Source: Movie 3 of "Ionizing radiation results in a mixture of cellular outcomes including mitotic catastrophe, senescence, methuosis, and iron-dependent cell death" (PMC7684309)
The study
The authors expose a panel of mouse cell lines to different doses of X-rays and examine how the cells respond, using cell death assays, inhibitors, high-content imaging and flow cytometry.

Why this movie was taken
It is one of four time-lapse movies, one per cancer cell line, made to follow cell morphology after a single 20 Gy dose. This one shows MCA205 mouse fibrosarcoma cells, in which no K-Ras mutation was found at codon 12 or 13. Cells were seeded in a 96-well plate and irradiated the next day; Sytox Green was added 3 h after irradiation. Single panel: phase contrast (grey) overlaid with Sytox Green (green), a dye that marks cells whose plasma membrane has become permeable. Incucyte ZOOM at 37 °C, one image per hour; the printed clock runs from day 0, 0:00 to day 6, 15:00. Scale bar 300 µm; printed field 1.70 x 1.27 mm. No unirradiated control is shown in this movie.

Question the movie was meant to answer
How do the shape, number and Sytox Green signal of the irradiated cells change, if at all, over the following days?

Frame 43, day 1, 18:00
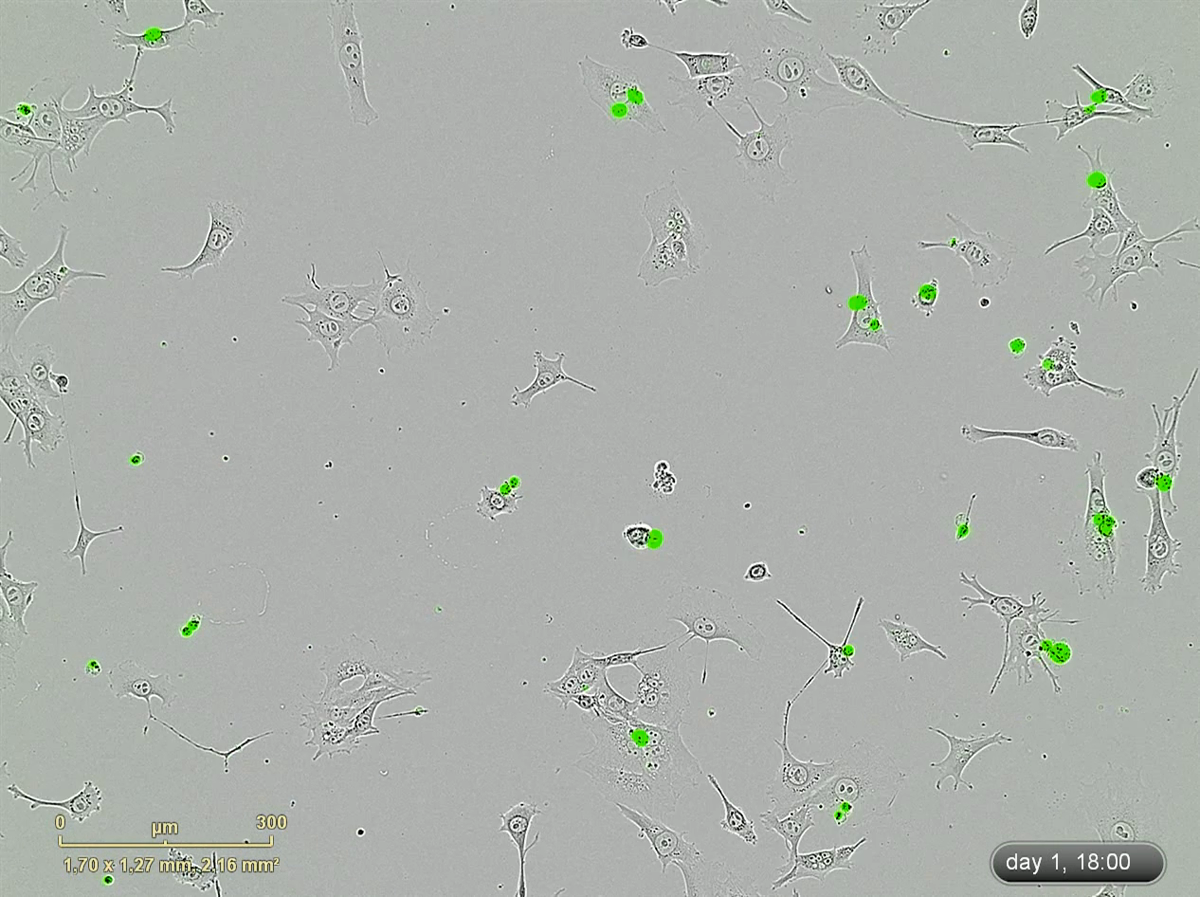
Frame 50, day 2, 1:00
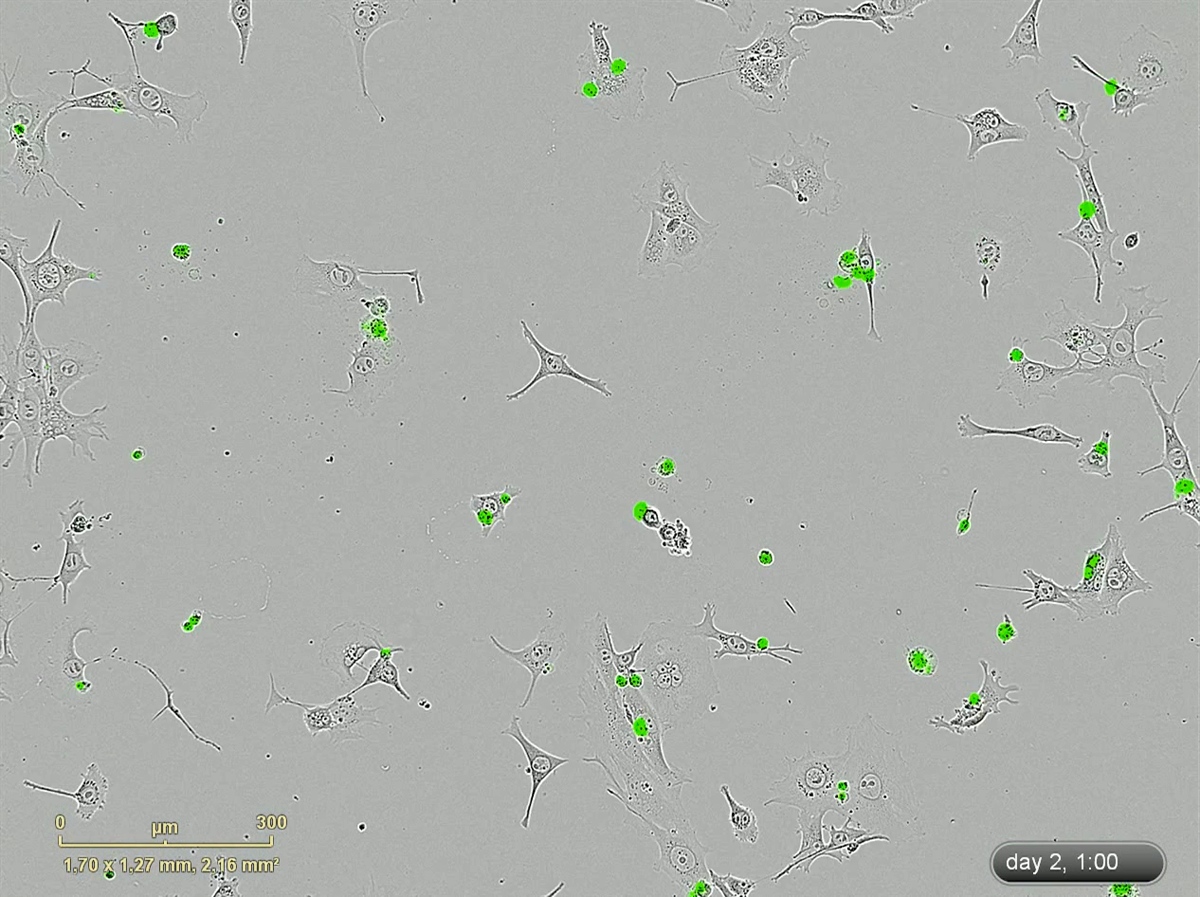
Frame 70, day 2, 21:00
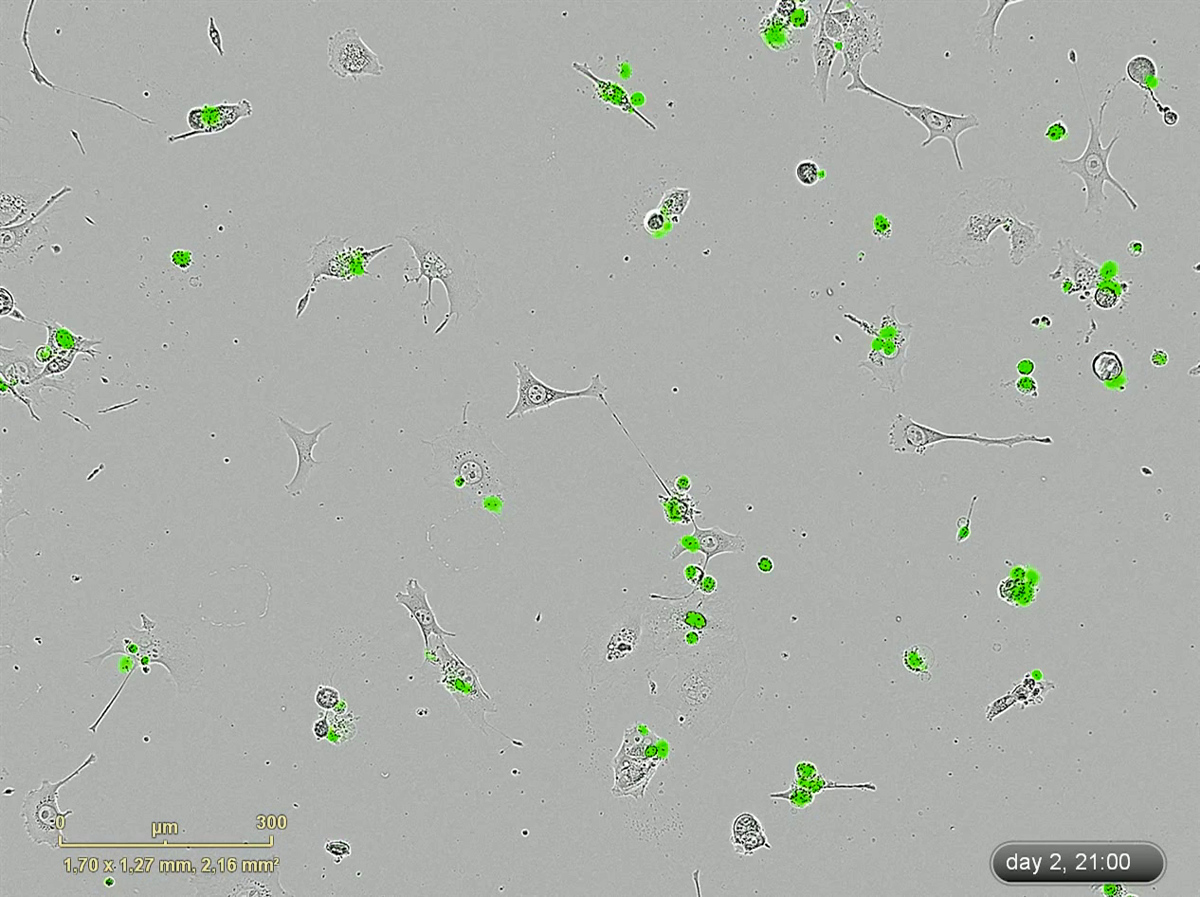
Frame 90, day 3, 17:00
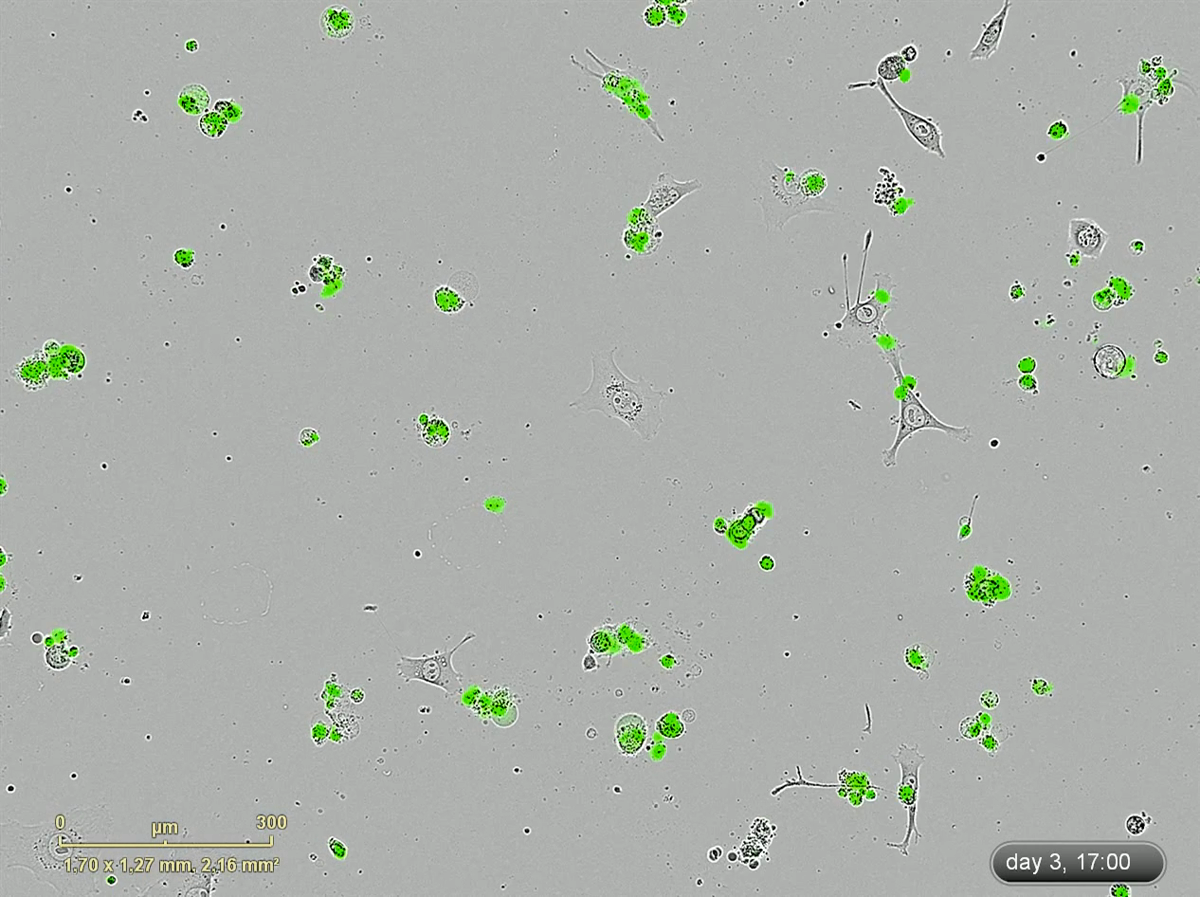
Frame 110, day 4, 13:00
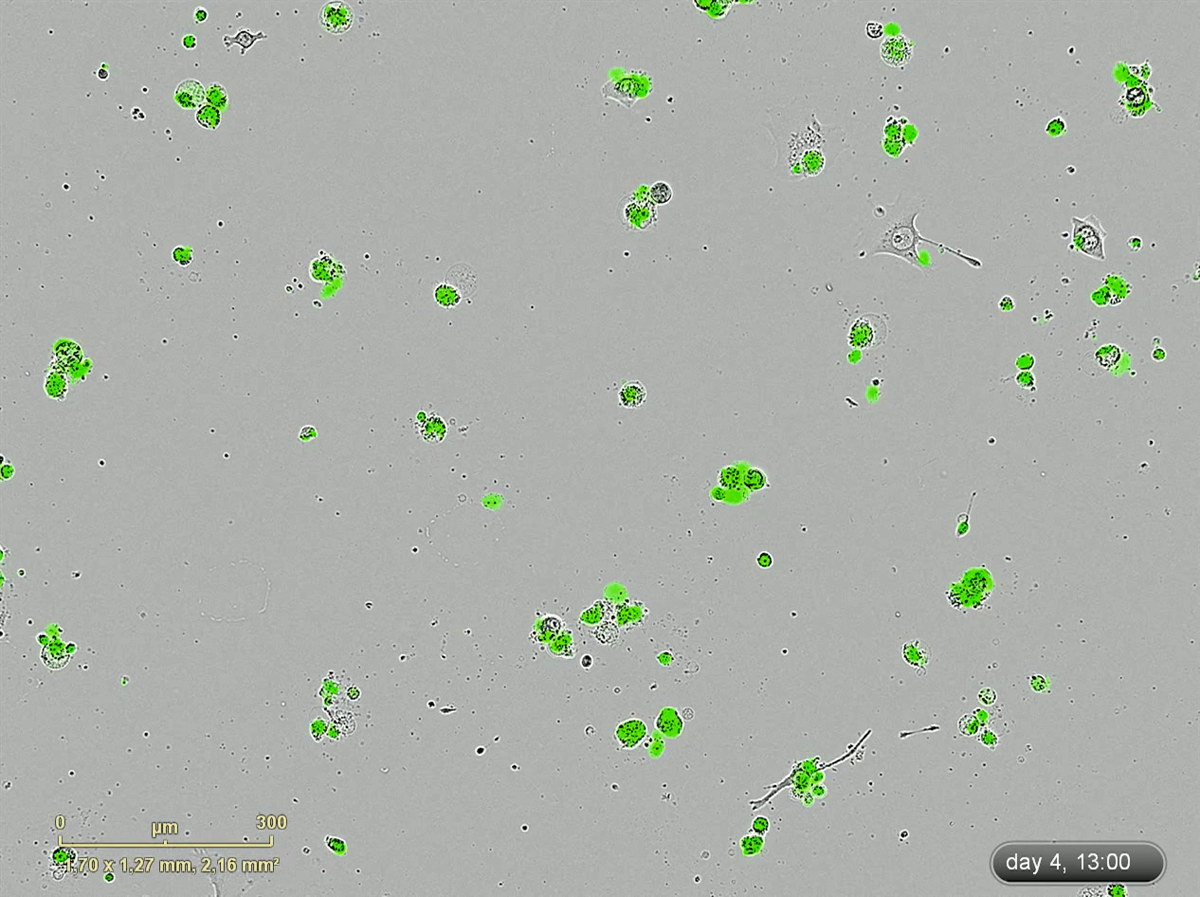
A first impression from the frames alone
A ballooned, Sytox-negative sphere lasts more than a day while its attached corpse keeps changing side. In the frames, a swollen phase-clear sphere with an inner ring, probably a nucleus, sits in nearly the same place from about day 2, 11:00 or 16:00 to day 3, 19:00. It excludes Sytox. By day 4, 0:00 it is granular and its core appears stained. A paler Sytox-positive body touches it throughout but lies on different sides in successive sampled frames (frames 65, 69, 70, 74, 78, 83, 87). A ballooned cell is usually read as being at membrane failure, yet this one apparently keeps its barrier for over a day. The changing side suggests that a loosely adherent sphere is rotating or that the corpse moves over its surface. A cell-in-cell structure, or a giant bleb from a dead cell, could also give the inner ring. A Sytox-positive body near this site at frame 55 leaves the sphere's origin uncertain. The notes do not describe this object.

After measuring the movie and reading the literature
Ballooned irradiated cell whose attached corpse circles it
In one movie of irradiated cells, one swollen but still dye-proof cell lasted about 30 hours while the dead body stuck to it was carried round it about three times in one direction, slowing to a stop a few hours before the swollen cell burst and let dye in.

The first reader noticed a ballooned, Sytox-negative sphere that outlived expectation while an attached corpse kept changing side. Hourly frames confirm this for that one object and show more order than the sampled frames could.

A rounding cell with a Sytox-positive body already attached appears at about frame 51. By frame 64 it is a clear sphere that excludes Sytox. It swells from about 17 to 22 µm radius; between frames 94 and 95 it collapses and part of it stains, leaving a ghost outline. It kept its barrier for about 30 h. Because it stains separately from the corpse, it is most likely a cell with its own DNA, not a bleb.

The corpse does not wander: it circles. From frame 66 to 94 it goes round 2.95 times counter-clockwise as displayed, with 26 of 28 hourly steps that way. In the best-sampled stretch, frames 70-88, it makes two turns at about 40 degrees per hour, no step above 77 degrees. Thermal rotation should give roughly 114 degrees by my estimate, not 724. Nearby debris and a fixed pair of dead bodies do not circle. Circling slows from frame 88, six hours before the burst, and is absent after it. A granule on the corpse points outward wherever found (26 of 27 frames), so the corpse does not roll. An oval inside the sphere keeps its orientation in frames 76-85, hinting that the surface moves over a non-turning interior; but the oval may be a lens image, it scatters later, and whole-interior correlation did not decide.

In MUCC, one sphere's corpse circles clockwise by about 520 degrees in 15 h, so direction is not fixed. That orbit then slows without a burst by movie end, which speaks against slowing as a death sign. A second swollen MCA205 cell burst without an orbit, and the 71-7 cell viewed had only one passage across it. The orbit was thus seen in 2 of 3 clean spheres, one picked by eye; CT26 was not adequately tested.

None of the source passages or figures checked, including Fig. S6 made from these movies, describes this. The nearest known result is in healthy Caco-2 cells, where dorsal actomyosin turns nucleus, cytoplasm, surface beads and debris one way at about 50 degrees per hour. I read the present case as a similar active surface rotation persisting in a swollen, dying cell (about 0.6), the cause being untested; weak flow turning a loosely held cell is the main rival. Actin or myosin inhibition, a nuclear label and minute-scale imaging would decide.

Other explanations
1. Passive Brownian rotation: my estimate for a free 20 µm radius sphere is about 27 deg/h rms, about 114 deg in 18 h; observed 724 deg with 17 of 18 steps one way. 0.05.
2. Fluid or convection swirl: nearby stuck debris and dead bodies do not turn, and angles are measured about the sphere's own centre so stage drift cannot make them; but a loosely held sphere could be turned by weak flow that leaves stuck debris still, and arrest after collapse could then be loss of looseness. 0.25. Not testable here.
3. Corpse rolling freely round the sphere: the granule stays outward. 0.05.
4. Giant bleb of the corpse: the sphere acquires its own green region on collapse. 0.07.
5. Entosis/cell-in-cell: the corpse is outside throughout; the inner oval could be nucleus, vesicle or lens effect. 0.05.
6. Several spheres passing through: excluded from frame 64 by hourly continuity.
7. Methuosis-like giant vacuole versus oncotic swelling as the cause of ballooning: cannot tell.

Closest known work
PMC12387757 (nearest; passages opened): isolated Caco-2 cells show clockwise nuclear and cytoplasmic rotation at about 50 deg/h, driven by dorsal actomyosin; beads on the dorsal surface rotate, and by chance debris apparently attached to the actomyosin ring circulated faster than the nucleus. Same: one-way circling of surface-attached material for many hours at similar speed. Left as new: it happens on ballooned irradiated cells (2 cells), in opposite directions in two lines, one followed to lysis; no shared mechanism is shown.
Abstracts seen only: PMC3118192, PMC4329815 (methuosis); PMC10657445 (swelling-activated NINJ1); PMC6432717 (chiral actin swirling in fibroblasts).
PMC7684309: source paper, passages opened.

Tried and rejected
Whole-interior polar correlation for rigid rotation: inconclusive. First automated ring search was too strict and missed the main sphere, so its blanks for main and CT26 are worthless. A looser search recovered the main sphere and seven other tracks in the main movie; of these one was the second swollen cell and the sites viewed in checks were multi-cell clusters with shifting corpses that I did not measure. Fixed chirality rejected: counter-clockwise in MCA205, clockwise in MUCC. Slowing as a specific sign of death: not supported by MUCC. First rotation script returned nothing and was rewritten. Literature searches for rotation and corpse transport gave no matching report.

